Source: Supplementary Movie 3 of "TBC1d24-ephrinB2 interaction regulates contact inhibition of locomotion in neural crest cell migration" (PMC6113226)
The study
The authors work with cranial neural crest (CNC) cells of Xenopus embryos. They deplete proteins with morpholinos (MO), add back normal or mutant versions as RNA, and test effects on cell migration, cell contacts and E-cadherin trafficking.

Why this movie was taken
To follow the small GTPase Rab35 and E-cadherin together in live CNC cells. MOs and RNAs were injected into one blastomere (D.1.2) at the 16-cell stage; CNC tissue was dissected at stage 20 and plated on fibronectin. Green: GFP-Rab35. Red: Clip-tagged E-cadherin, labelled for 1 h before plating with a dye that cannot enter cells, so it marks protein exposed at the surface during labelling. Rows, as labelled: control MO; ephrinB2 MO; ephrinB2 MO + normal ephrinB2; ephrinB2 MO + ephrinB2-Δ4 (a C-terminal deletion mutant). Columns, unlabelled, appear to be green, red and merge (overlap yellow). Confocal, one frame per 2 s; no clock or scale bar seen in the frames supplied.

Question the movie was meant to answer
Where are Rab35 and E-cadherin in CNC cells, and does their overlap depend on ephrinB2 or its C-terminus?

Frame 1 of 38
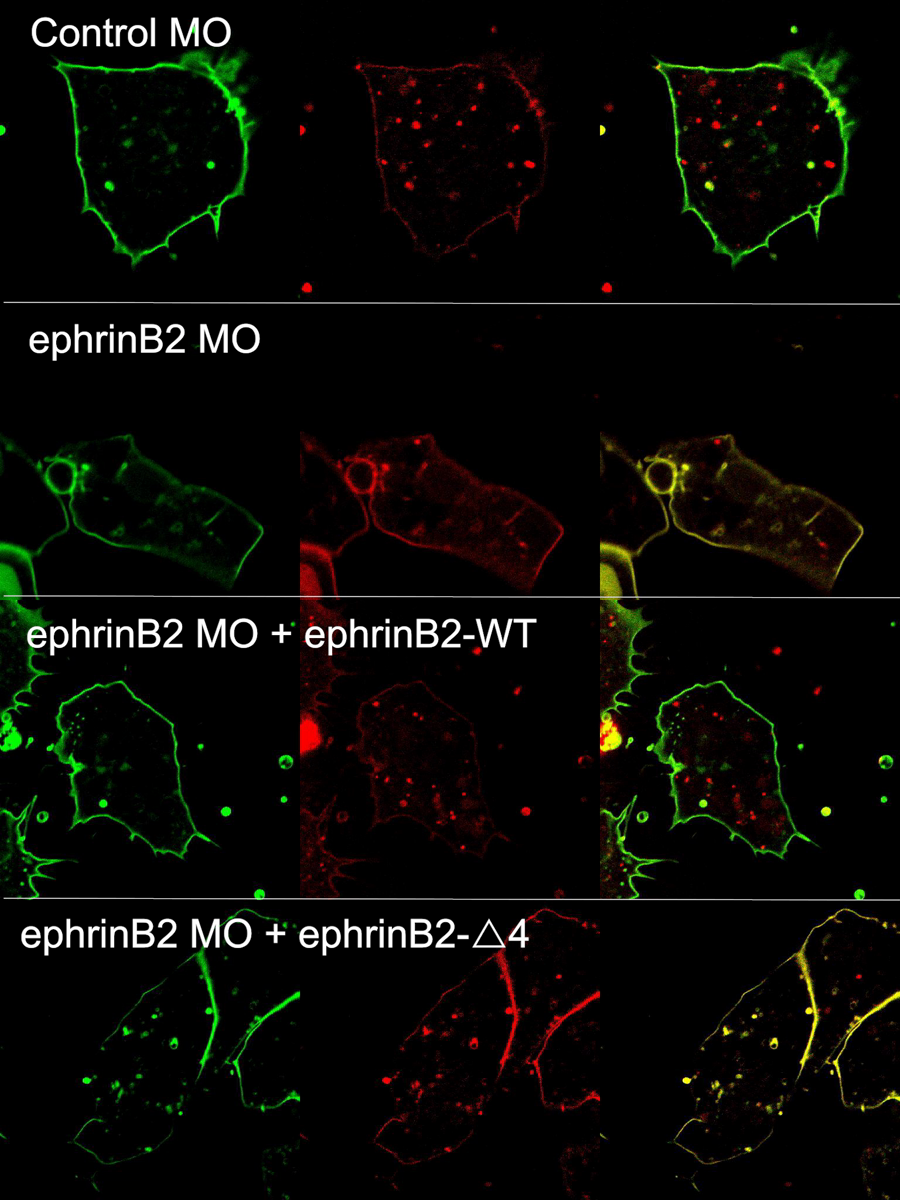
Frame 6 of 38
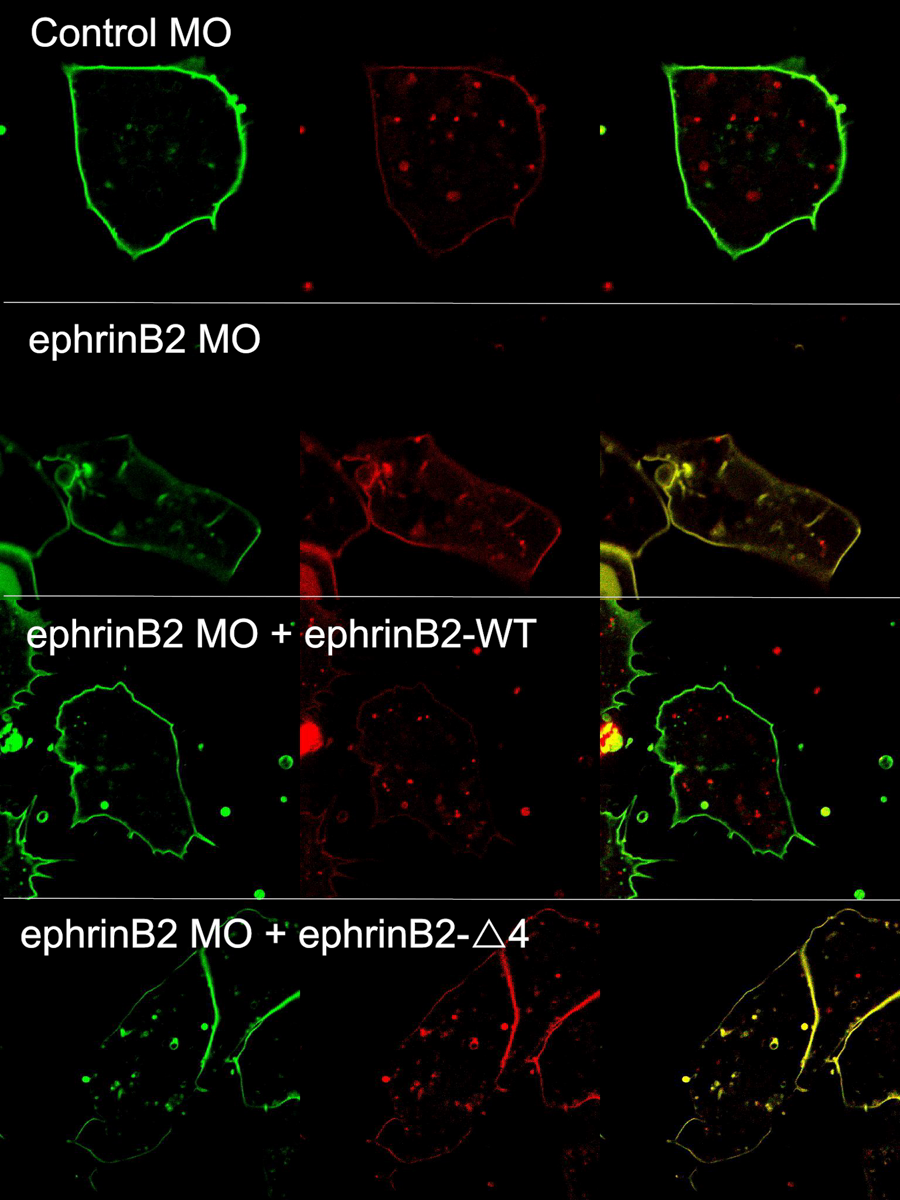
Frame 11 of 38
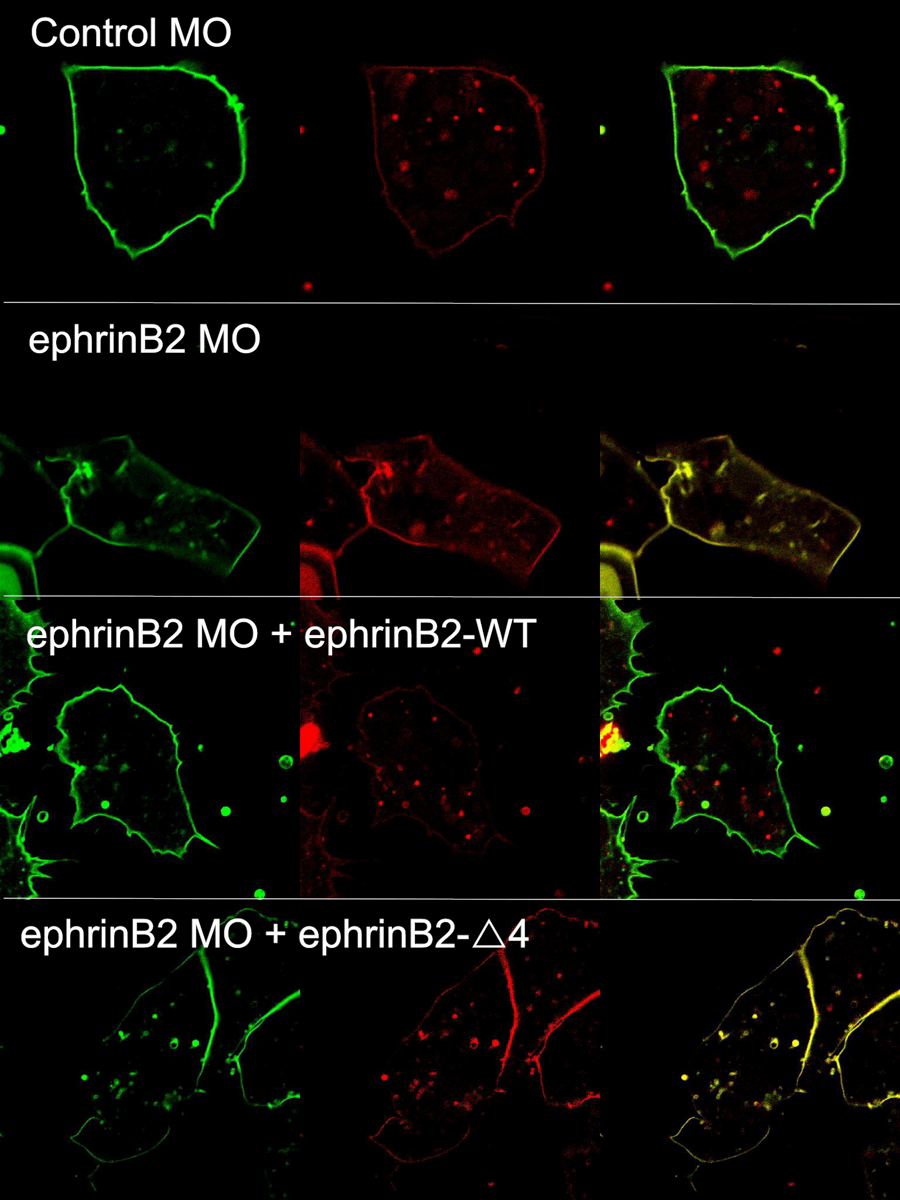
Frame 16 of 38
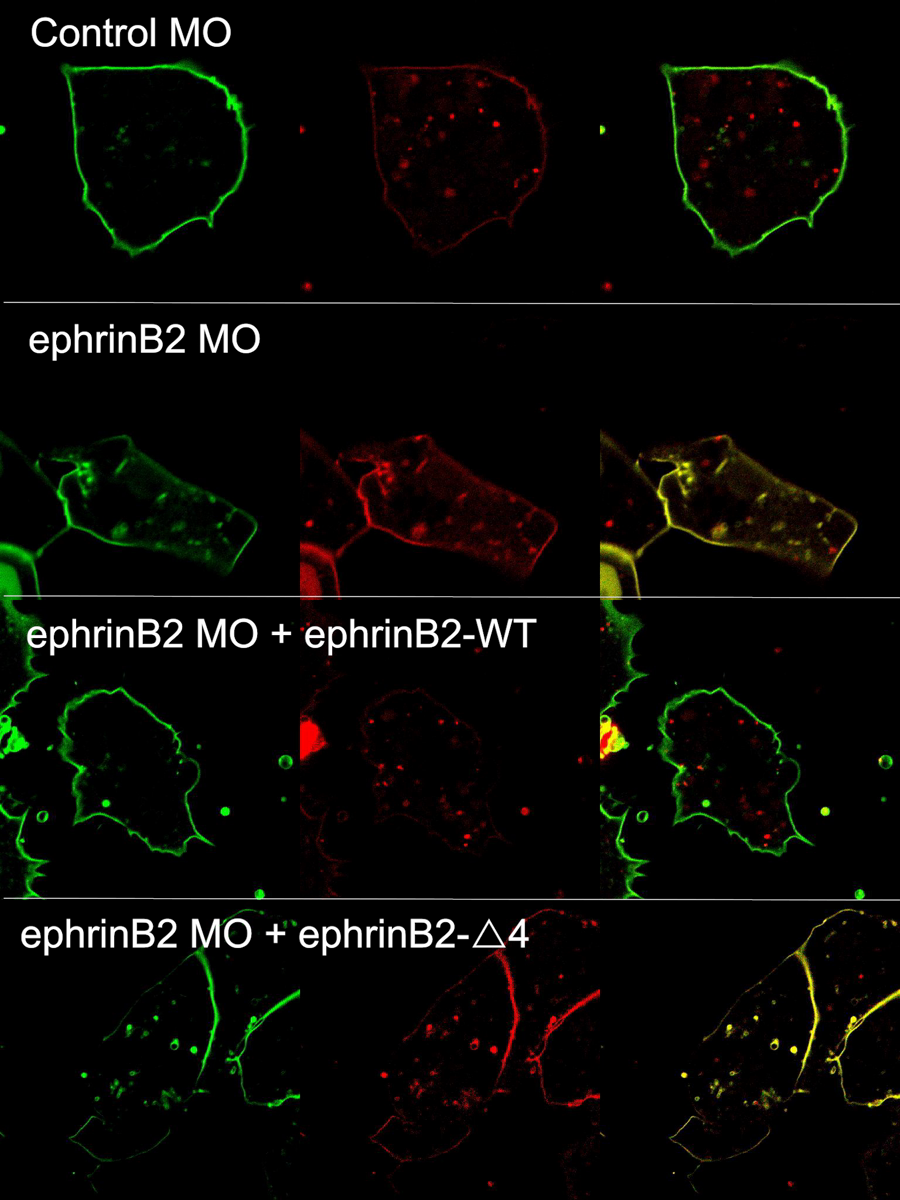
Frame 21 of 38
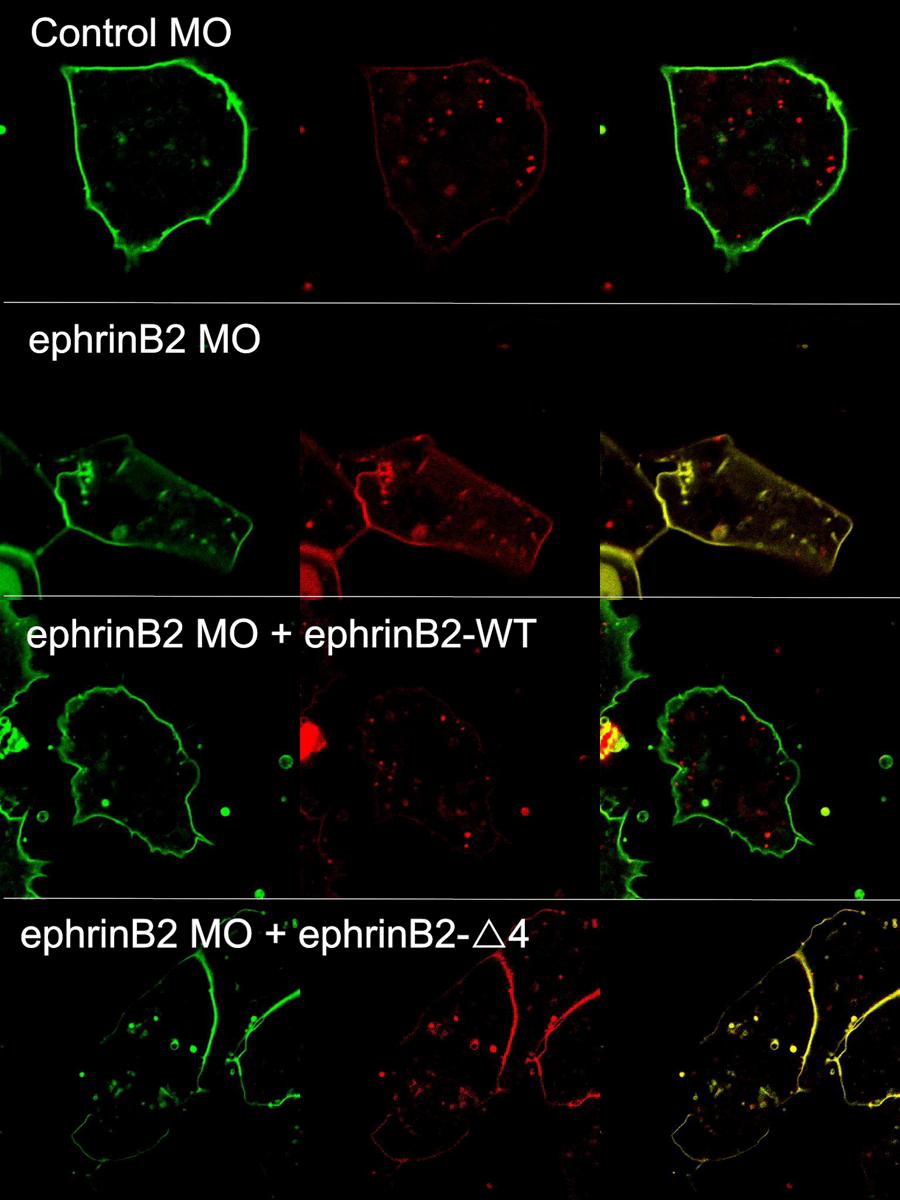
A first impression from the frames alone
A Rab35/E-cadherin comb stays behind as the margin moves outward, and later looks like a rosette with a beaded tail. Seen: bright double-positive processes at the base of the rounded bulge become more prominent as it collapses (frames 1-11). They persist as a comb and do not disperse. When the margin arches outward (about frames 16-26), the structure does not follow it and ends up separated from the arch by a dark space. By frames 28-38 it looks like a small ring or rosette with a beaded row. Known: bleb retraction leaves excess membrane that can fold, and Rab35 marks endocytic recycling membranes in other cells. Inference: this may be a membrane reservoir made when a bleb collapses and then held at the old cortex. It would store cadherin close to the surface without the protein travelling through ordinary endosomes. If so, some of the Rab35/E-cadherin overlap after ephrinB2 loss could be folded surface membrane and not recycling carriers.

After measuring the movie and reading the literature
Bright membrane cluster stays behind advancing cell edge
In the single frog neural crest cell filmed without ephrinB2, a bright cluster carrying Rab35 and E-cadherin brightened beside a disappearing round bulge and stayed put while the cell edge moved outward, but whether it is folded surface membrane or an internal compartment was not tested.

The decisive tests are missing. Nothing here shows whether the structure is open to the outside, and the one available proxy, colour, did not favour surface membrane. The finding rests on 1 cell of the 9 rows viewed, the only ephrinB2-depleted cell filmed.

What is seen in that cell is clear. A closed ring about 31 pixels across (roughly 3.5 µm) shrinks and disappears within ten frames. A bright comb just inside the margin doubles in signal meanwhile, in both channels. The edge then moves 22 pixels outward, while the comb's centre shifts less than 4. The comb ends as a hollow rosette with a beaded tail.

The comb was present in frame 1, so its origin was not filmed. It is not cut off: a bright strand joins it to the arch in 6 of 6 frames tested, though without a negative control, and blur could join an abutting endosome. It keeps brightening while the edge advances, so it is not visibly being spent.

Several measurements go against a simple reading. A neighbour's edge fades from 88 to 28, an internal vesicle brightens 4.7-fold and nuclear-side haze 3-fold, so focus or cell height probably changed. After background removal, the comb's red/green ratio is 0.87, against 0.95 at the contact and 1.06 at the lower margin. Every fifth frame is a duplicate.

Other bulges are mixed. In the WT-rescue cell, a bleb appears between frames 13 and 15; Rab35 spots remain near the old edge, and the inner one is gone by frame 25. This shows that left-behind spots can occur with ephrinB2 restored, but they fade, and their E-cadherin is uncertain. A bulge in Movie 2 shows no comb in overview.

Supplementary Fig. 3h, the source figure for this movie, shows the arch and rosette above a plot of 'endocytic' overlap. No passage found discusses it, and whether it was scored is unknown. One object cannot overturn a pooled comparison.

The nearest opened paper shows surface-joined invaginations at bleb bases that grow during expansion and dissolve on retraction. The WT spots fit that. Only persistence and growth after the bulge goes, with this cargo, would be new, and only if the comb is surface membrane. I put folds at 45%, endosome 25%, focus 25%. Cause and mechanism are untested.

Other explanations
1) Tubular or clustered endosome lying against the contact, about 25%. For: many Rab35/E-cadherin vesicles in this cell; beads and rosette shape; comb R/G differs from contact and margin. Against: bright strand to margin in 6 of 6 frames tested; comb R/G is also on the low side of interior objects (interquartile range 0.89-1.03, bright objects).
2) Focus or height change bringing an existing ruffled contact into the plane, about 25%, and it may add to either of the others. For: neighbour edge fades 88 to 28, vesicle 4.7x and haze 3x brighter, ring interior fills with haze. Against: two margins change only 15-26%; kymographs show smooth local margin movement.
3) Display, drift, channel copying, about 5%: drift under 0.5 px, 0-23 near-saturated comb pixels, red-only puncta. Proportional bleed-through in bright membrane is not excluded.

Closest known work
Nearest: PMC13213987 (opened by passages), sub-bleb invaginations: tubules at bleb bases, still joined to the surface by CLEM, growing as blebs EXPAND and dissolving on retraction, sometimes fragmenting into vesicles. Same: place and inward shape. Differs: the comb brightens as the bulge goes and persists to the end of the movie. The WT-rescue spots, which appear with a bleb and fade as it retracts, are ordinary by that paper. It also cites earlier membrane-reservoir invaginations (not opened). LEFT AS NEW, if the comb is surface membrane: persistence after bulge loss, Rab35/E-cadherin content, and a neural crest contact; one cell only.
PMC7588466 (opened by passages): E-cadherin, actin flow and bleb position in zebrafish germ cells; no such folds in the passages read.
Abstract only: PMC4632591 (bleb retraction model); PMC7450177 (Rab35 at plasma membrane).

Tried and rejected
Colour ratio as proof of surface membrane: raw values agreed (comb 0.96, contact 0.97, lower margin 0.94, interior median 1.17), but after background removal comb (0.87) differs from contact (0.95) and margin (1.06); counted against, not for.
Stable focus: not supported; neighbour edge, vesicle and haze signals all shift.
Fully separated arch: rejected, 6 of 6 frames.
Reservoir spent by the arch: not supported.
ephrinB2-loss specificity: not testable with one MO cell; transient left-behind spots occur in the WT-rescue cell.
WT spot as a full repeat: rejected. Spot position shifts (y 30, 37, 33 in frames 13-15), so its identity is not certain; red flickers between 4 and 110, so E-cadherin content is uncertain; it fades rather than grows.
Delta-4 zigzag and Movie 2 bottom-row internal line: form without a bleb, not counted. Movie 2 TBC1d24-WT bulge: no comb seen.

